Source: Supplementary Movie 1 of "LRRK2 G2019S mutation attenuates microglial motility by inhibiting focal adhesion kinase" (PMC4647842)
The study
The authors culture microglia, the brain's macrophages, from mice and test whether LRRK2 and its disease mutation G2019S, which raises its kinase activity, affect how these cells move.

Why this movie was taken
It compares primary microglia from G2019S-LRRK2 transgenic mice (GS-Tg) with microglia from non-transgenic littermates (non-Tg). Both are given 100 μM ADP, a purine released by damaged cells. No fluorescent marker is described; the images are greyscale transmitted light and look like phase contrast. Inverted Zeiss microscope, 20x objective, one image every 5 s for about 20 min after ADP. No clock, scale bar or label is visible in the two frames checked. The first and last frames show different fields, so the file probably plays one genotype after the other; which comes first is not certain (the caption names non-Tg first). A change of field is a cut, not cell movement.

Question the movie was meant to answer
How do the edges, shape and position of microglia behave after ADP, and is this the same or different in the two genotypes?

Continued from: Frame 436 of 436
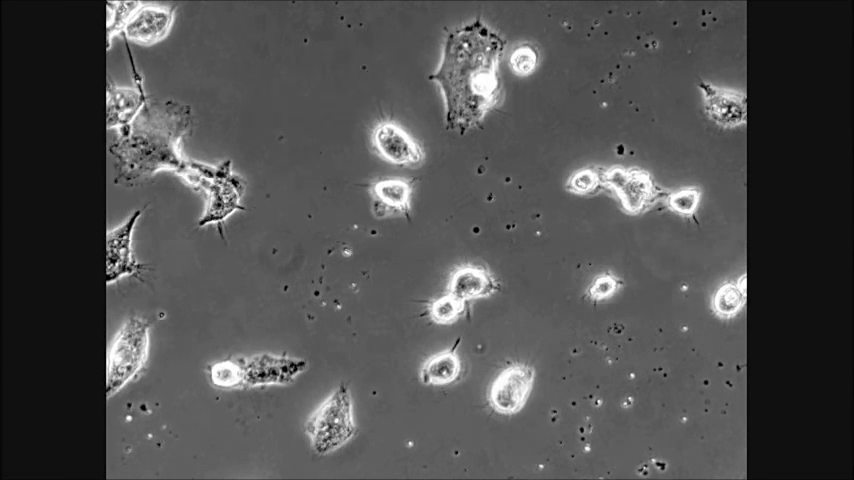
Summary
Microglia move by building Arp2/3-branched actin at their edges, gripping through integrin adhesions, and contracting and releasing their rear with myosin. In other work, ADP attracts them through P2Y12 (PMC7769883). Times assume about 6 s per frame, which spreads each recording over the stated 20 min, and could be off by a fifth. They count from the abrupt fluid disturbance and 8–10% brightening that comes 8–9 frames into both recordings, probably ADP addition.

In the first field, titled non-transgenic, attached cells changed little at first and were ruffling vigorously by about 5 min, when the first flat sheet was already out (frame 87). By about 11 min several had laid flat lamellipodia facing different directions (139). By 16–19 min some bodies followed their fronts and one cell withdrew its tail (192–216), while other sheets folded.

After the title card (219), G2019S cells had active edges even before the disturbance (243–250). They ruffled and spread within about 3 min (282) and polarized by about 8 min (334). They then lost their fronts by about 14 min (387), and many had rounded up, trailing fine fibres, by about 19 min (436).

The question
The movie answers this partly. In both genotypes, edges ruffle and open flat sheets (frames 74–139 and 282), so overactive LRRK2 does not block the early response. The later outcome differs. Cell-covered area kept rising in the non-transgenic field, ending about 45% above its low point, and a few bodies advanced. In the G2019S field it rose by a quarter to a third, then fell back to its starting value as many cells folded up their fronts, withdrew their feet and became compact with little net movement (334–436), although some flat cells stayed spread. This suggests that G2019S cells maintain protrusions and travel less well.

The study's companion recordings partly support a role for the kinase: G2019S cells given either LRRK2 inhibitor opened broad sheets and gained more area than their DMSO controls. Those controls differed, though, one field keeping its added area and the other nearly returning to its start, so late rounding is not constant. The two fields here also began differently, with more round cells in the non-transgenic one, and travel was modest in both. One field per genotype and no untreated control prevent a firm conclusion. Adhesion turnover and FAK were not measured.

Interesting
First, many G2019S cells rounded up late while fibres stayed attached. Adhesion tips may outlast support for the front as myosin contracts the cortex. The rounding is clear, the mechanism a guess. Imaging paxillin and phospho-FAK live, with LRRK2 or ROCK inhibitors and a no-ADP control, would separate kinase activity, contractility and stress.

Second, the touching left pair in the first field built fronts facing away from each other, and the upper-right cell's fan buckled where it met a neighbour (192–216). This could be contact inhibition of locomotion, which would orient cells when ADP gives no direction. Confidence is low from two contacts; comparing front angles in many touching and isolated cells would test it.

Third, a solitary round cell never responded while its neighbours ruffled. It may lack P2Y12, adhere poorly or be unhealthy, and I cannot tell which. P2Y12 staining, calcium imaging and a viability dye, matched to each cell's movement, would distinguish these.

